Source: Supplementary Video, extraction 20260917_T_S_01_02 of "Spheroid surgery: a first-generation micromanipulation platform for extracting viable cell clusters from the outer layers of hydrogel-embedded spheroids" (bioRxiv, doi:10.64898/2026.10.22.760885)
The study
The authors test a manual, pressure-controlled glass micropipette for removing cells from the outer layers of living tumour spheroids embedded in a synthetic hydrogel (TrueGel3D) under culture medium.

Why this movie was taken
It records one attempt aimed at a single cell of a T-47D (human breast cancer) spheroid, the second of two on this specimen. The borosilicate micropipette is filled with trypsin; its pressure can be made positive or negative. The view appears to be the live camera of the manipulation microscope (40x water-immersion objective, Dodt gradient contrast): one greyscale panel, no fluorescent marker. Grey levels show optical contrast only, and out-of-focus objects blur. No clock or scale bar is visible in the first and last frames; frame interval and pixel size are not stated. Tips across the study were about 3.5 to 14 µm wide.

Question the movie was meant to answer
What happens to the targeted cell and its surroundings during micropipette manipulation?

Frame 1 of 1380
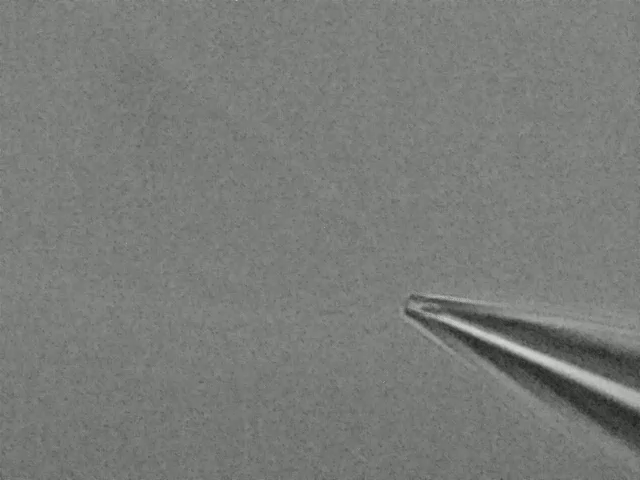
T-47D cells are luminal, epithelial-type breast cancer cells. In other work they hold together mainly through E-cadherin junctions, anchored inside each cell to a contractile actin cortex, with desmosomes and some deposited matrix adding strength. A cell in a spheroid's outer layer is therefore tied to its neighbours on its inner and lateral faces, while its outer face meets the hydrogel. To remove it alive, those ties must fail before its own membrane does. The pipette works on both sides of that balance. Trypsin can cut the extracellular parts of adhesion proteins, though calcium bound to cadherins and any serum inhibitors in the medium would slow it. Suction pulls on the membrane and cortex, loading the remaining junctions. The attempt tests whether one cell comes free, and whether it tears, blebs or drags neighbours along.

None of this has visibly begun. The glass tip is sharply focused with no cell at its mouth, and the surrounding field shows no cell outline, even in the close-up. The spheroid probably lies at another depth or outside the view, so the target's starting health and attachment cannot be judged yet. Nor can the frame show whether pressure is on or trypsin is leaking out.

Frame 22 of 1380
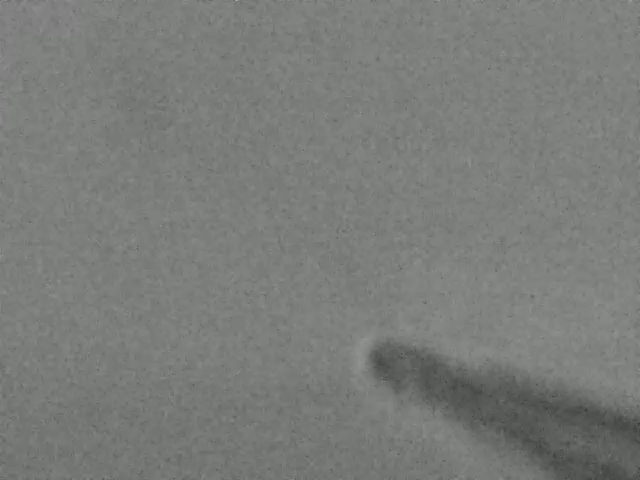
No T-47D cell has been engaged yet, so its junctions, cortex and membrane remain untested. What changes is inside the pipette: a small patch of irregular, refractile material just behind the mouth, already faintly present at the start, lengthens step by step up the lumen until about frame 15. That direction suggests fluid is being drawn inward, by negative pressure or capillarity, carrying something with it. It has no smooth, rounded outline like an intact cell, so it is probably hydrogel fragments or precipitated protein; unmarked contrast cannot separate these. Tissue left over from the first attempt is unlikely, because that movie shows a pipette more than twice as wide.

This could matter for the target: inflow would dilute the trypsin at the tip, and a partial plug would weaken the suction reaching a cell's cortex. The tip then shifts quickly and blurs as it leaves the focal plane, probably being lowered or raised to find the spheroid, which is still not visible.

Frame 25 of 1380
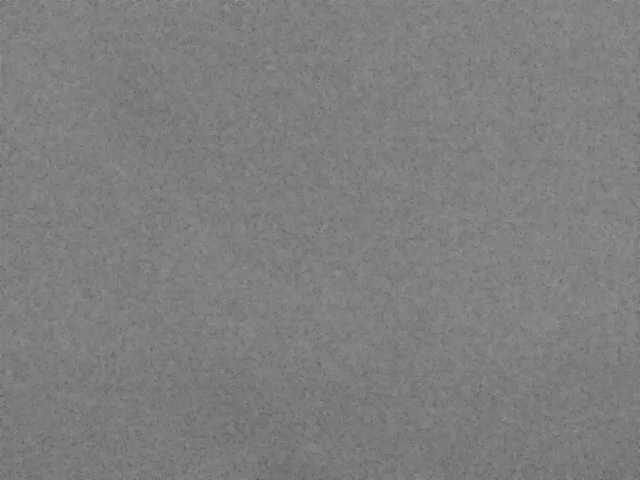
No T-47D cell has come into view, so nothing yet shows how the target's junctions or membrane respond. The pipette vanishes completely within two or three frames, leaving an even field with no cell border, nucleus or debris. Hydrogel and medium probably fill this plane: a water-swollen synthetic gel refracts light almost like medium, so Dodt contrast shows little until a cell's membrane or dense interior bends the light.

The loss of the tip fits a large change of focus toward the spheroid, but withdrawal of the pipette, a stage move or a break in the recording would look the same. It therefore neither confirms nor rules out the earlier guess that the pipette itself was being lowered or raised. If the tip is now far from the spheroid, any leaking trypsin would dilute in the medium before reaching cell-cell adhesions, but that distance cannot be judged here.

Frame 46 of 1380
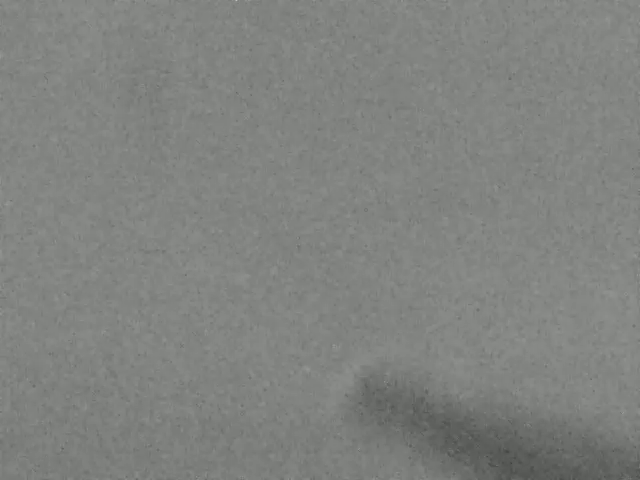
No T-47D cell is in contact with the pipette yet, so the target's adhesions and membrane are still untested. The field stays empty until about frame 43. The pipette then returns by frame 46 as a broad, dark shadow with its walls and mouth unresolved, so it lies well outside the focal plane. Its return makes a permanent withdrawal unlikely and fits the tip and focus being brought back together on the way to the spheroid, though the frames cannot show which one moved.

The blur also hides whether the material in the lumen is still there, leaving the possible plug unresolved. No gel deformation is visible around the tip, but a clear hydrogel would show little even if it were pierced. Any trypsin leaking now would spread by diffusion and probably reach distant cells only weakly. A faint smudge that keeps its place throughout is more likely optical than a cell.

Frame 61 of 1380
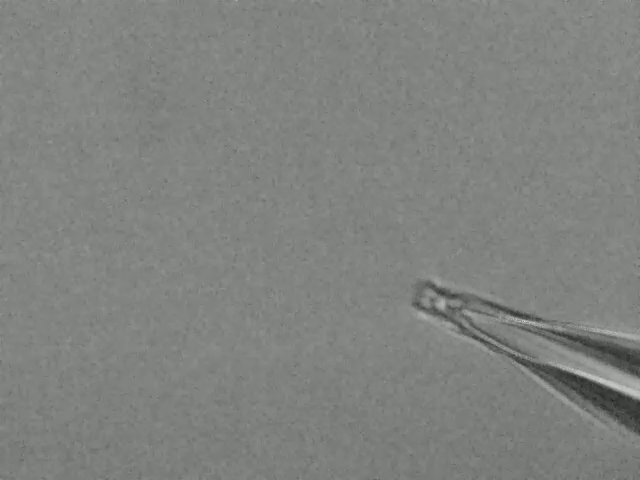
No T-47D cell has been reached yet, so the target's junctions and cortex still carry no visible load. The interval does settle one open point: the material in the pipette survived the move, because as the tip sharpens between frames 46 and 51, irregular refractile granules are again visible just inside the mouth. They look different from frame 51 to 59 mainly because the focus changes, and they hold still from frame 59 to 61. That suggests residue stuck to the glass or little net flow, rather than continued inward drift, though so short a pause cannot separate the two.

If the residue narrows the opening, both trypsin delivery and suction on the target would be weaker, and protein in it could use up some of the enzyme. The surrounding field shows no cell border, so the tip is probably still in medium or clear hydrogel away from the spheroid.

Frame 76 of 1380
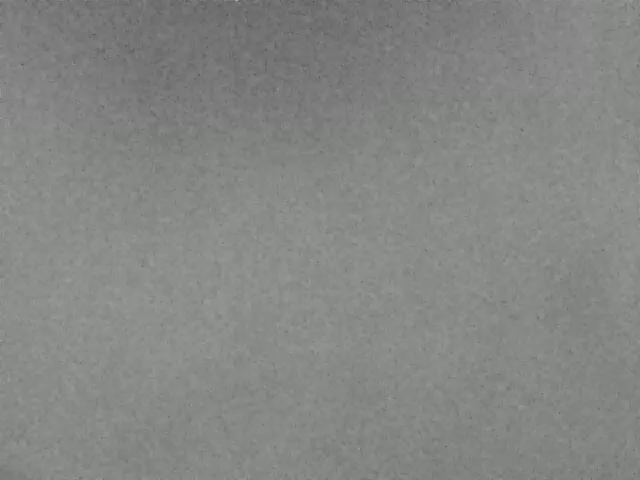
The spheroid itself may be coming into range for the first time, although no T-47D cell can be made out and nothing has touched one. The pipette blurs by frame 63 and is gone by frame 66, and the plane stays empty through about frame 73. By frame 76 a broad, soft shadow covers the side of the field away from where the tip had been. It is far wider than the blurred pipette was, which fits a thick mass of packed cells: many membranes, nuclei and organelles bend and scatter light, so even an unfocused spheroid would darken the view. A gel edge, debris or uneven illumination could look similar, and only resolved cell borders would decide.

This repeats the earlier loss of the tip, probably because focus is moved first and the pipette follows in steps. With the tip out of view, trypsin leakage and the state of the residue in its mouth cannot be followed.

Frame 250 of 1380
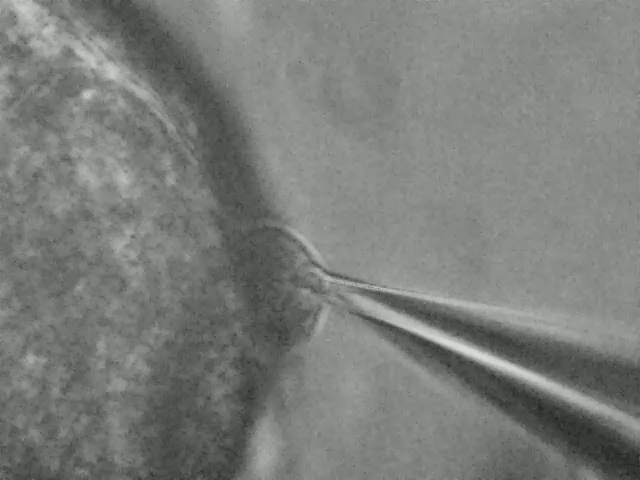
The pipette has reached a T-47D cell, loading its membrane and cortex for the first time. The earlier shadow resolves by frame 134 into the compact spheroid, and by frame 163 a dome-shaped cell bulges from its otherwise smooth surface. The dome has a granular interior, as expected of cytoplasm with organelles, so it is probably a cell rather than a clear bleb. Its rounding suggests cortical tension outweighs adhesion, leaving it held mainly at its base. It could be loosely attached, dividing, dying or partly freed by the first attempt.

The tip, still carrying granules near its mouth, closes in from frame 192 to 221. By frame 250 it meets the dome and seems to dent it, its outline bending sharply at the mouth; slight suction or overlap in depth could look similar. The cell stays attached, without visible tearing or blebbing. Trypsin, if flowing, would now act at close range, though the base junctions are on the far side.

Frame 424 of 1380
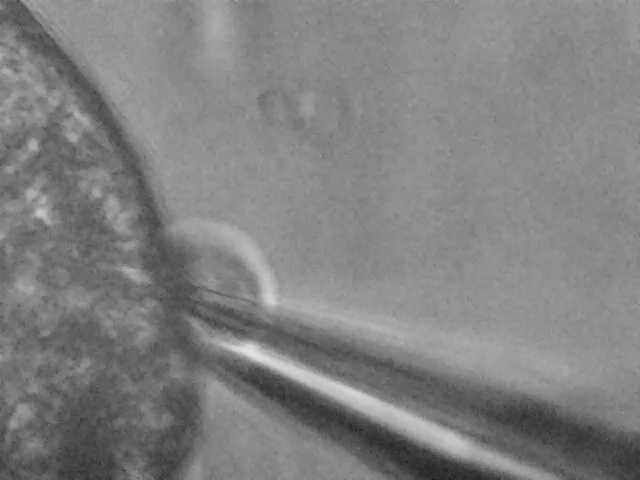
The target cell absorbs repeated contact without coming free, so its basal adhesions are still stronger than the forces applied. At 253 the dome's rim shows through the glass, so part of the first contact is overlap in depth. At 268 and 271, however, the cell's apex is drawn into a point at the mouth, as suction or sticking would do. By 277 the dome is smoothly round again and the tip lies in the notch where it meets the spheroid. The membrane let go without visible tearing, and the actin cortex probably recoiled elastically. The granular interior, clear at 337, strengthens the reading of a whole cell rather than a bleb.

Working at the notch probably aims trypsin or mechanical shear at the junctions themselves. The tip backs off to the dome's edge by 366, faces the apex at 395, then lies across the base by 424, possibly pressing into neighbouring cells or passing above or below them. The dome keeps its place on the spheroid, with no clear swelling, leakage or detachment. Its changing bright and dark rims follow focus, so they do not show membrane damage, and any partial junction cutting would be hidden.

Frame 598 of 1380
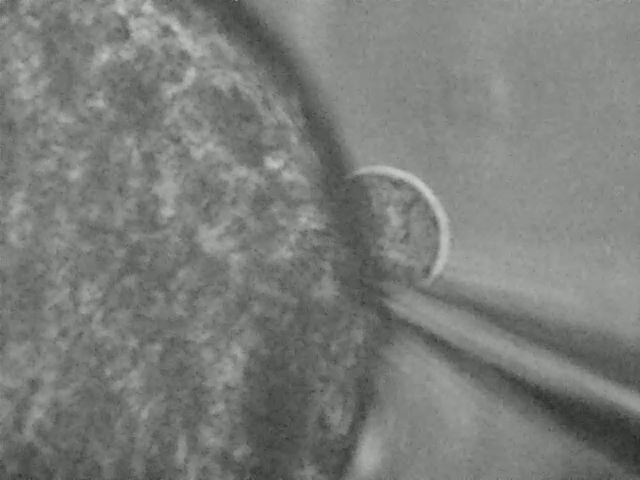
The target cell stays anchored to the spheroid through a second round of work, so its remaining adhesions still outlast the pipette's load. When the tip backs away at frame 511, the dome's outline is continuous down to the spheroid, with no neighbour visibly torn or dragged. The earlier pass across the base therefore caused no obvious rupture, and much of that overlap may have been at another depth.

The tip touches the cell's lower flank at 540. At 553 and 556 the outline near the apex is again drawn to a point at the mouth, then rounds off by 559: a brief grip by suction or sticking that the basal junctions withstand. The tip returns to the notch by 569 and is still there at 598, probably to shear or digest the junctions, where cortical tension already pulls against adhesion. Sharper focus shows dense, granular cytoplasm inside a smooth rim, without blebs, collapse or clear swelling, which argues against gross membrane failure but does not prove viability.

Granules at the mouth suggest the residue persists, perhaps limiting flow. The spheroid shifts with debris in the surrounding gel, so this is probably stage movement rather than the pipette towing tissue.

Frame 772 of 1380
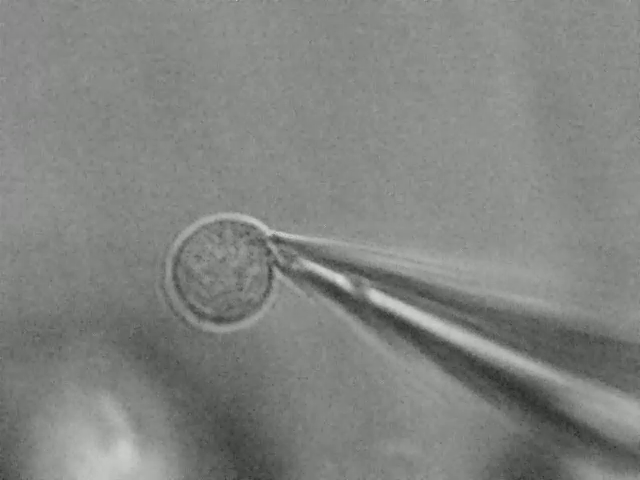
The adhesions holding the target T-47D cell fail before its membrane, so it leaves the spheroid whole. The cell is still a dome at 634 with the tip at its base. As the tip draws back at 637 the mouth passes to the outer flank, and by 643 the cell has shifted about two thirds of its diameter outward and a continuous rim encloses it. It then sits still against the spheroid, on the mouth, until 655. By 658 a clear gap opens with no visible tether, so little strength was left in the attachment.

Suction probably holds the cell, so the residue did not block the pipette fully, though sticking to glass is possible. Trypsin cutting, repeated shear and the final pull could each have broken the junctions. A low contact area from the start would also make release easy.

Once free, the cell is nearly spherical, as expected when cortical tension is no longer opposed by adhesion. Its size and granular interior hold steady without blebs, arguing against rupture. No neighbour comes along; a small peak on the spheroid's edge, visible from 658 to 748, may be the pulled attachment site. The cell crosses more than its own diameter without visible deformation, suggesting medium or loosened gel there. The spheroid then leaves the view when the field shifts after 757.

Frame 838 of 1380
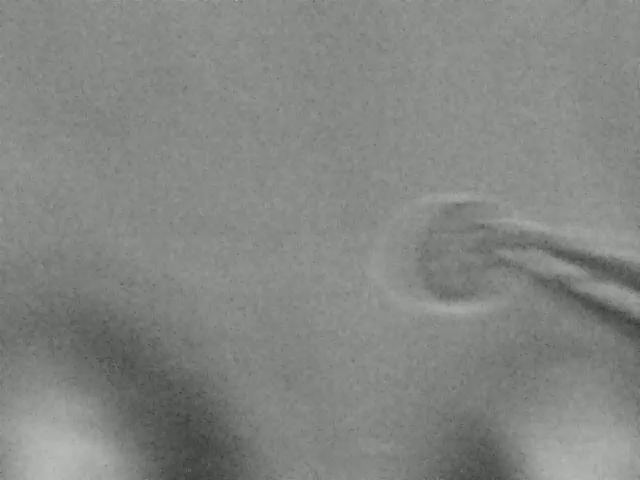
The freed T-47D cell stays whole on the pipette mouth and is towed by it, so the hold is stronger than the drag of the surrounding fluid. After 772 the cell shifts about half its diameter and then rests until 814, keeping its rounded outline, size and granular cytoplasm, with no bleb or obvious tongue of membrane drawn into the lumen. The mouth is much narrower than the cell, so cortical tension probably resists the suction. A dark mark inside the lumen stays at about the same distance from the tip, which fits little net flow, perhaps because the cell plugs the opening; adhesion to glass could also hold it.

Between 817 and 832 cell and tip travel together by about two cell diameters while the blurred masses nearby stay put, and no tether or neighbour follows. The step from 835 to 838 is different: cell and masses move together, so there the view is shifting. The cell's crescent look at 838 is defocus, not collapse, though blur would hide small damage. Those masses were already in view beside the source spheroid, so they are separate bodies, probably other spheroids at another depth.

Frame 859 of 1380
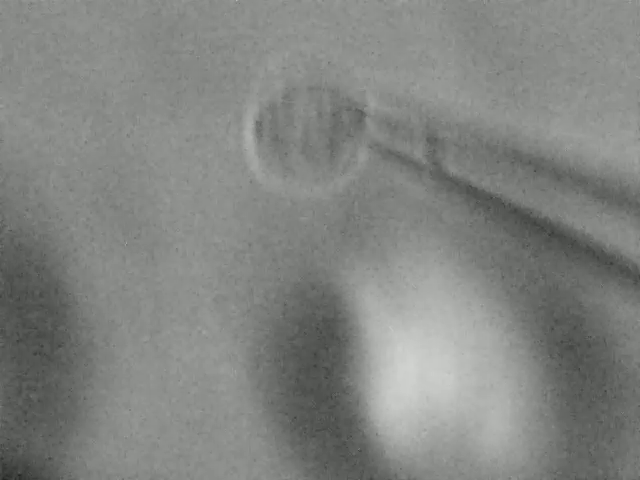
The freed T-47D cell stays intact and held at the pipette mouth, with its cortex still keeping it round. When it comes into focus at frames 841 and 845, it has a continuous rim and dense granular cytoplasm, without blebs or spilled contents. This supports the reading that the crescent at 838 was defocus.

The mouth overlaps the cell's edge at 841 and 845. It may lie at a slightly different depth, press a shallow dent, or draw in a little membrane. Puncture cannot be excluded, but the diameter hardly changes through 859, so neither major volume loss nor swelling is evident. The dark mark in the lumen keeps its distance from the tip, which again suggests little net flow.

From 838 to 859 the cell, tip and blurred masses mostly shift together, so this displacement is probably the view moving rather than the pipette towing the cell through fluid. It therefore adds little evidence about grip strength. The masses are probably spheroids at another depth.

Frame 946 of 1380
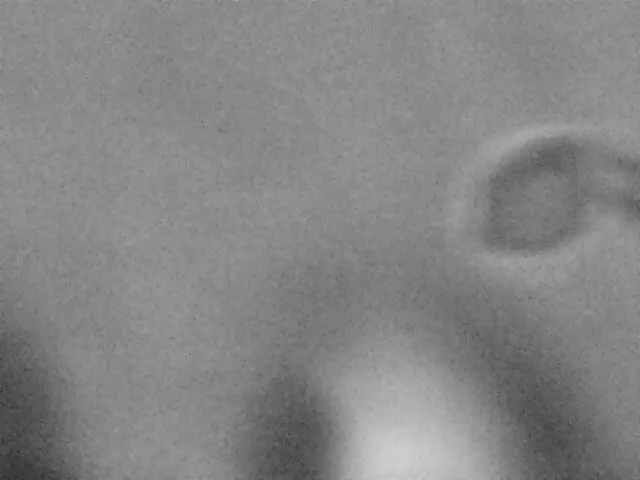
The pipette tows the freed T-47D cell a second time, and its hold again withstands the drag. Between frames 888 and 931 the cell moves a little over two of its own diameters, fastest before 917, while the blurred masses behind it barely shift. Together with the earlier tow of similar length, this shows a stable grip rather than a momentary contact. No tether or trailing cell follows, so the surroundings along this path offer little visible resistance, as medium or softened gel would.

In sharp focus at 873 and 917 the cell keeps a continuous rim and granular cytoplasm, without blebs or leakage. The mouth overlaps its edge, through suction, indentation or a depth offset. At 917 and 931 the cell looks less circular, with a blunt corner away from the mouth; drag or suction may be straining the cortex, but rotation or oblique contrast could look similar. By 946 cell and masses shift together and the cell blurs, so that last step is probably a view and focus change.

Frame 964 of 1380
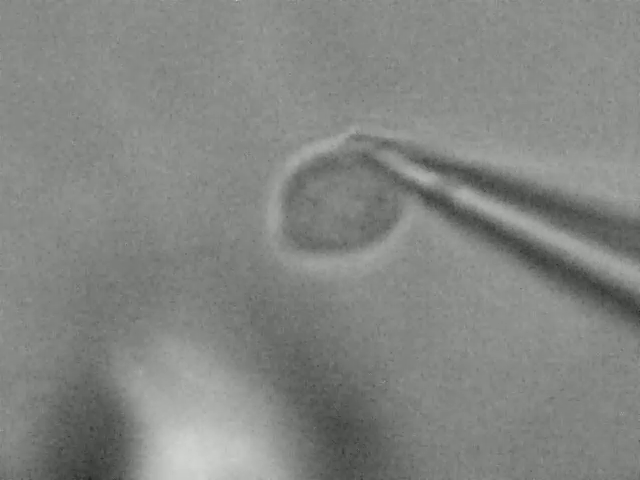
The freed T-47D cell stays whole and attached to the glass, but it is no longer being towed: cell, tip and blurred masses shift almost together, mostly before frame 949, so the view is probably moving.

Refocusing helps show how the cell is held. At 952 and 955 its rim continues past the blurred pipette end, while from 958 the sharp tip lies across the upper flank and ends near the cell's edge. This favours a depth offset, with the cell partly above or below the glass, over deep aspiration. Sticking to the glass becomes more plausible, but a small suction contact would fit too. The slight peak at the mouth could be drawn membrane or the glass lip.

The cell remains slightly oval, with the blunt corner seen earlier, although towing has stopped. That weakens my suggestion of drag; sustained contact strain or uneven cortical tension is likelier. Granular cytoplasm without blebs or spillage still argues against gross rupture.

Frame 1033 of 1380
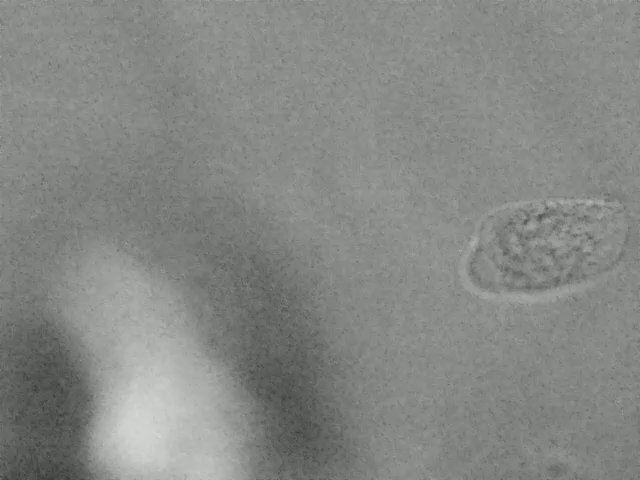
The T-47D cell comes off the pipette mouth but keeps following it. It still travels with the tip until 979. Between 979 and 982 it drops sideways off the glass by about a third of its width while the blurred masses stay put, and a gap opens. A slackening of suction, a small outward pulse of pressure or the peeling of a sticky contact would each do this; no pressure reading separates them. The cell then keeps following at roughly half the tip's pace and pauses when the tip does, around 999 to 1010. It moves the same way again between 1021 and 1033, after the tip has left view. A faint wisp beside the cell at 999 and 1010 could belong to a thin strand of matrix, drawn membrane or released DNA; fluid entrained by the pipette could also drag the cell.

The cell also lengthens roughly along the pull, as a cortex under one-sided tension would, though rotation could contribute. Sharper focus at 1021 and 1033 shows coarse granules and a clearer zone at the far end: perhaps organelle-poor cytoplasm or a shallow bleb. The rim shows no obvious rupture, but viability remains unknown.

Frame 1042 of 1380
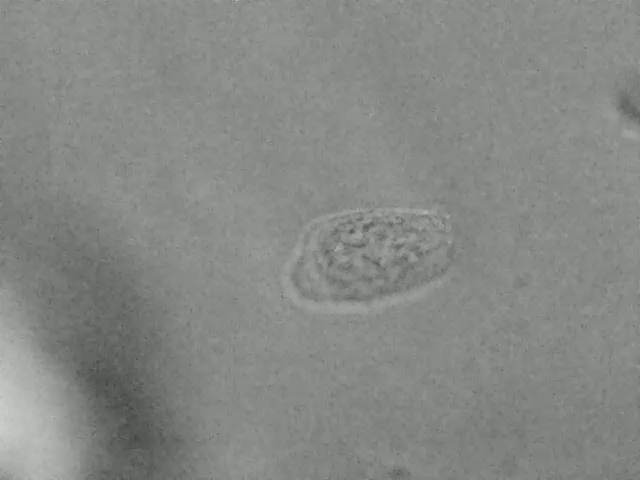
The freed T-47D cell probably does nothing active here. It, the large blurred mass and a speck of debris sweep the same way by nearly the same distance, so the view is moving rather than a strand hauling the cell. The streaked granules at frame 1035 are motion blur, and the cell rests once the shift ends around 1041. This interval therefore adds no support for the tether I suggested.

The cell keeps its elongated shape with no glass touching it. If one-sided pull caused that shape, the cortex has not yet recoiled: a remodelled actin network could relax slowly, although a persisting hidden load or simple rotation would also fit. The clearer zone at one end neither grows nor pinches off, which favours organelle-poor cytoplasm or a stable, shallow bleb over an expanding one. The rim stays continuous around dense granules, without visible spillage or swelling, but viability remains untested. A blurred dark object entering beyond the other end could be the returning tip or debris.

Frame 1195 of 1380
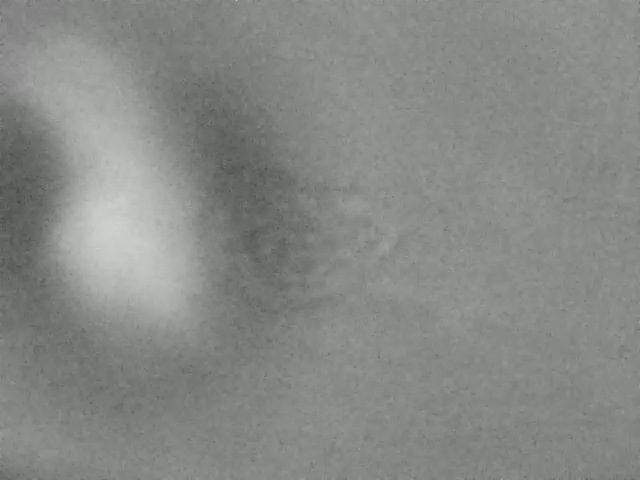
The freed T-47D cell is now carried by its surroundings rather than held in visible contact with glass, and it is moved to and fro. By 1067 it has moved more than half its length away from the large blurred mass, with its leading upper corner drawn to a point; by 1093 it is partway back. It swings out and back again between 1117 and 1141, and out once more between 1165 and 1174. It then returns by more than its own length within about six frames, to lie beside the mass by 1180. A detached cell has little to crawl on, and crawling would be far slower. A nearby speck moves out with the cell at 1165 to 1171 while the mass stays still, which favours moving fluid or gel over a strand pulling the cell alone; pull through an unseen strand, or sideways shift during refocusing, is not excluded. Only between about 1144 and 1165 do cell, speck and mass mostly move together, as a view shift would make them.

The cell's contrast fades and its outline looks about a third longer by 1165 than at 1042, with the rim incomplete. Fine granules are sharp again at 1114 to 1120, so much of the fading is a depth difference, but flattening or osmotic swelling could add to the size, and membrane leakage cannot be excluded. The final overlap with the mass could be at different depths and does not show reattachment.

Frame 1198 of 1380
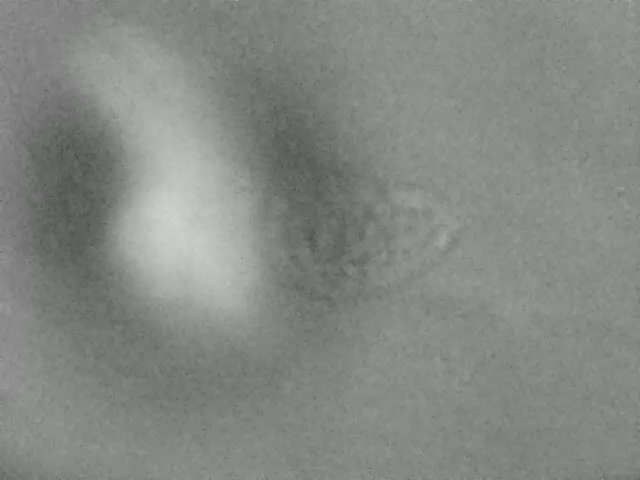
The freed T-47D cell probably does nothing active here: it and the large blurred mass sweep the same way by nearly the same distance within three frames, so the view is moving, not fluid or a strand hauling the cell. That shared shift shows no attachment between them, because a stage move would carry both regardless.

The cell also returns partly to focus, which lets its integrity be judged again. By frame 1198 part of a curved rim is visible, with granules clustered on the side facing the mass and a clearer zone toward the tapered far end. The same layout was present before the cell faded, so the fading was probably defocus, not lysis, and the cytoplasm has kept its uneven organelle distribution. A bright spot at the tapered end could be a small membrane fold, stuck debris or an optical highlight. The rim nearest the mass is lost in shadow, so contact there, and viability, remain unresolved.

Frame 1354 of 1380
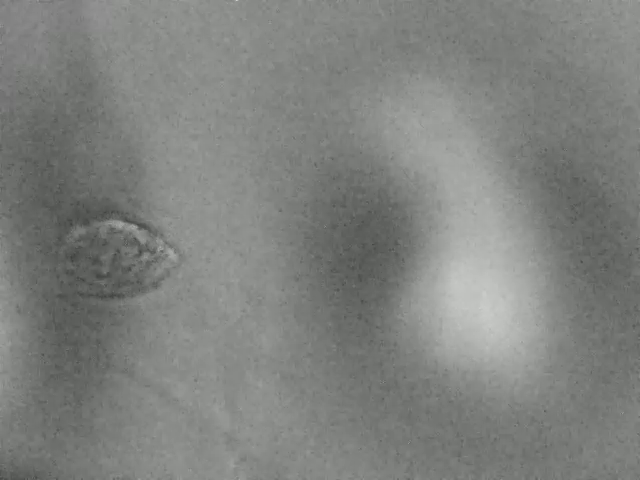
The freed T-47D cell is not stuck to the blurred mass. It keeps its place beside it until about 1213, then drifts away by more than its own length before 1240 and is still drifting when last seen at 1261. Crawling is far too slow, so fluid, moving gel or an unseen pull by the pipette is carrying it. Their earlier overlap was therefore probably two objects at different depths.

The cell is lost by 1264, and no cell is in view through 1276. When the view swings back, a compact cell lies on the opposite side of the same mass, whose curved outline persists throughout. It stays there to about 1315, then moves clear in two quick hops, by 1318 and at 1327, and rests. In the last hop a faint line and a shadow edge near it shift with it while the masses barely move, as if one layer of gel or fluid slid.

Whether this is the same cell is uncertain. It has a similar taper, and the earlier fast return shows such a crossing is possible. But its outline is much smaller than that of the faint cell at 1250, and its rim and granules far more distinct. Refocusing, rounding or volume loss could explain that, as could a second cell already lying between the masses. At 1328 and 1354 its rim is largely continuous around dense granules, without obvious blebs.

